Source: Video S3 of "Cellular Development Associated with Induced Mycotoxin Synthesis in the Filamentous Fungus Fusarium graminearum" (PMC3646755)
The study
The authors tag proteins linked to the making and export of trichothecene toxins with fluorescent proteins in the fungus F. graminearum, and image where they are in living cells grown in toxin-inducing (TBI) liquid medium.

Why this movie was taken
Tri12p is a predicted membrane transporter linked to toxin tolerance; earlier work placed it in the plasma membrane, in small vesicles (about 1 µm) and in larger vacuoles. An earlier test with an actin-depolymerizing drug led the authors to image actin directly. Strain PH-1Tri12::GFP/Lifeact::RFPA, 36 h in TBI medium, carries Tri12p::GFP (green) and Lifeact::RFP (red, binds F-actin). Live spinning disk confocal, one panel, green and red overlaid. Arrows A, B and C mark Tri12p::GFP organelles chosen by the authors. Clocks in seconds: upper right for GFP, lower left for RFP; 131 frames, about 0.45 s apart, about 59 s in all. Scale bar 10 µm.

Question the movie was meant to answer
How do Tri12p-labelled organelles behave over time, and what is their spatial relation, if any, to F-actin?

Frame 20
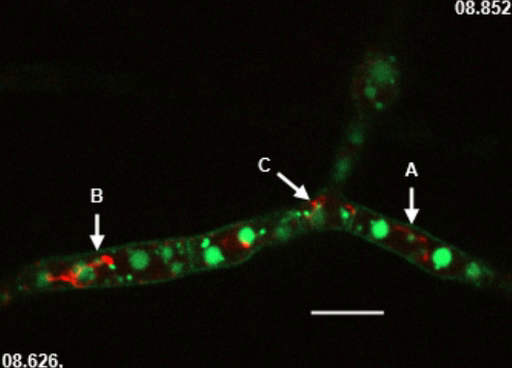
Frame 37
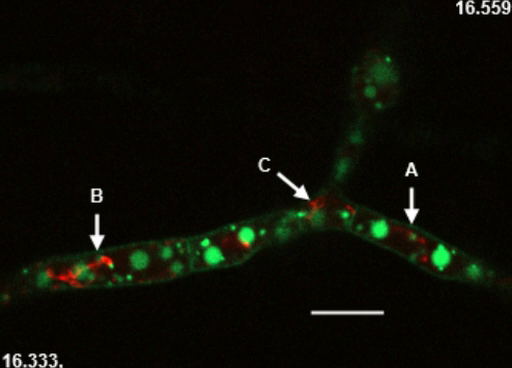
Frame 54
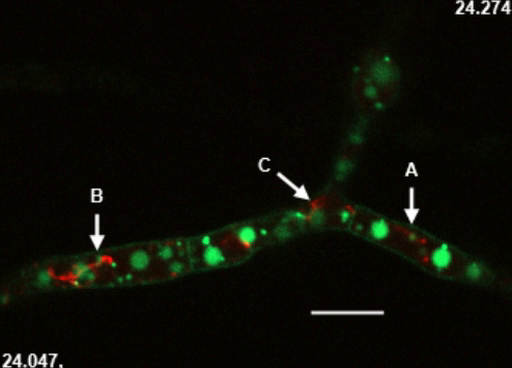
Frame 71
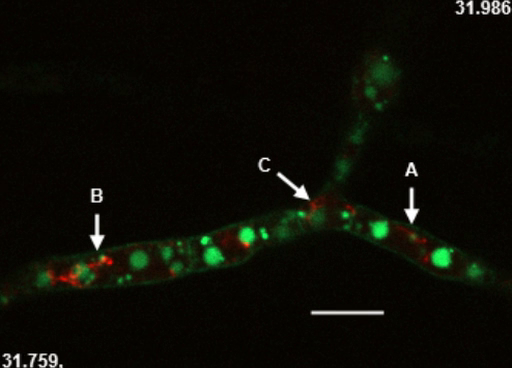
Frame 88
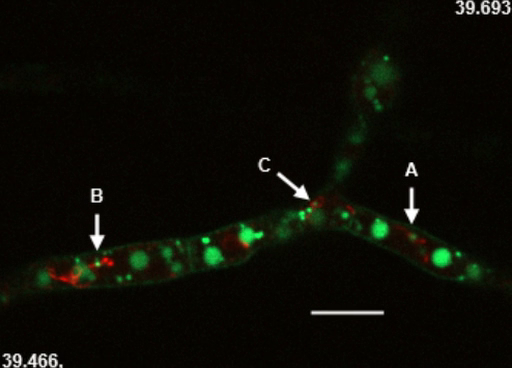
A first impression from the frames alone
Tri12p vesicles reuse the same few stopping points on one nearly stationary actin structure. Frames: a GFP spot sits at the hook tip at about 6.6 s, through most of 8-22 s, again at 24-29 s and near 34 s, just off the tip around 41-45 s, and at the tip from about 52 s to the end. The cable base is occupied faintly at 15-22 s and brightly at about 38-47 s. The shoulder is occupied at about 10, 30-36 and 48-50 s. Between visits the sites are empty or below detection. The return to fixed points, with slow moves between them, suggests (inference) discrete capture sites on actin rather than uniform binding along the cable. Bright vacuoles give no matching Lifeact signal, so bleed-through is unlikely to create the overlap. Focus could create false absences.

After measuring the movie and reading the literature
Vesicles keep returning to one actin hook
In one living fungal cell, small sacs carrying a toxin-linked transporter repeatedly reach, linger on and leave a nearly motionless actin hook, but most other actin structures in the cell show no such traffic and nothing shows that the hook has special docking points.

What counts against the claim comes first. Visits are not spread unevenly along the hook, and most actin in this cell is not revisited: 7 of 9 Lifeact structures get no more visits than moved copies of themselves. Tests that could show cause (z-stacks, acute actin loss with both labels, a tagged motor) are not available.

The return visits themselves are real. At arrow B, Tri12p vesicles sit at the hook tip in about half of the frames, in about six spells, with long spells on the cable and four at the top of the bend. The field does not drift and the hook moves only 2-3 pixels. Empty periods are true local losses of signal, while an off-actin vesicle stays detectable, though it fluctuates. Two spots occupy the tip together at times, so it is not one spot blinking; focus may explain some short gaps.

The hook is busy: 30 summed visits against 8 for the same shape moved nearby, with 0 of 500 copies as high. Mean occupancy is not significant (p=0.08). Matching copies for distance to vacuoles and cell edge leaves the excess (0 of 41), but that match is crude. The structure at C also exceeds its copies. These are 2 of 9, both marked by the authors' arrows, and even the rest of the actin at B is not raised.

Discrete capture sites are not supported. Unevenness along the hook (p=0.56), its best point (p=0.46) and the most visits at one point (p=0.14) are ordinary. On-actin tracks are neither slower nor longer, and wander more. One spot moves from cable to bend in frames 107-110 and one seems to return at 80-85, so some reuse may be one vesicle shuttling. Several vesicles without evident Lifeact never move, and repeat visits occur in Video S2 without an actin label. Video S4, the one other movie with both labels, shows almost none, but its vesicles are dim and its ring moves.

My reading, about even odds: transient association with this one stable bundle, with some shuttling. Seen are the visits; binding to actin is inferred. Confinement is the main rival.

The paper already reports tethering, transient overlap and bidirectional movement for this video, and plots arrow B once. Yeast work knows vesicle retention on actin. What remains new is a return count at one hook, and the finding that most actin here shows no such excess.

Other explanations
1. Crowding or confinement between vacuoles and cortex, with actin incidental: about 30%. For: 7 of 9 actin structures are not raised; spots at (120,279), (128,277), (359,227) and (284,220) stay put for 131 frames with no evident Lifeact; repeat visits occur in Video S2's dark-red class, >=4 visits in 7.9% of pixels. Against: distance-matched copies do not reproduce the hook's visits (0 of 41), though 41 copies and a mean distance are a crude match.
2. Discrete capture sites on the actin (reader's reading): about 7%. For: the tip is above the 95th percentile for occupancy and the 98th for visits (threshold 25). Against: no excess unevenness or single-point reuse. Low occupancy at about 7.1 um along the contour (0.04) may be geometry or display saturation.
3. Focus loss, the same vesicle leaving and re-entering the plane: about 8% as the main story; likely behind some short gaps (broad dim spots at 30-31 and 53). Does not explain two spots at once.
4. Bleed-through, drift, duplicate frames: about 5% together. Field is stable. Red at green spots is only 2-12 grey levels above the surround (20-30 in all), against about 110-300 along the hook, so a little bleed-through is possible but cannot make the hook.

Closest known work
Nearest: PMC3646755 (opened), same cell and same arrow B; tethering, transient overlap and bidirectional movement already stated. Left as new: a count of return visits at this hook, and that 7 of 9 actin structures show no excess.
PMC4775215, yeast Pan1 (opened, keyword passages): endocytic vesicles associate with actin cables, and endosomes gather in actin clumps in a mutant; same kind of retention, other organism and cargo.
PMC5794197, F. graminearum myosin I (opened, keyword passages): repeats that Tri12 vesicle motion needs F-actin; motor left open; no stopping points seen.
PMC4860496, A. nidulans cables (not opened, abstract start only). PMC5461480, myosin Va at actin crossings in vitro (not opened, abstract start only): a lead, not a test.

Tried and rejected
First detection took membrane and vacuole rims, about 66 spots per frame; replaced by a cytoplasm mask. Tracking of the shuttling vesicle switched to a neighbour near frames 80-90, so no speed is given; the move rests on viewed frames. Kymograph between 2 and 4 um is the vacuole and unused. An earlier view that actin in general is visited more (>=4 visits in 11.6% of bright-red pixels against 3.1%) was withdrawn: without the hook it falls to 4.5% against 3.4%. My earlier wording that vacuoles give no red was too strong. Structure at (411,235) passed only against 13 matched copies (p=0.13 unmatched) and is not counted. S4 comparison weak. The hook was chosen after the fact and pixels and frames are not independent, so all p values are descriptive.

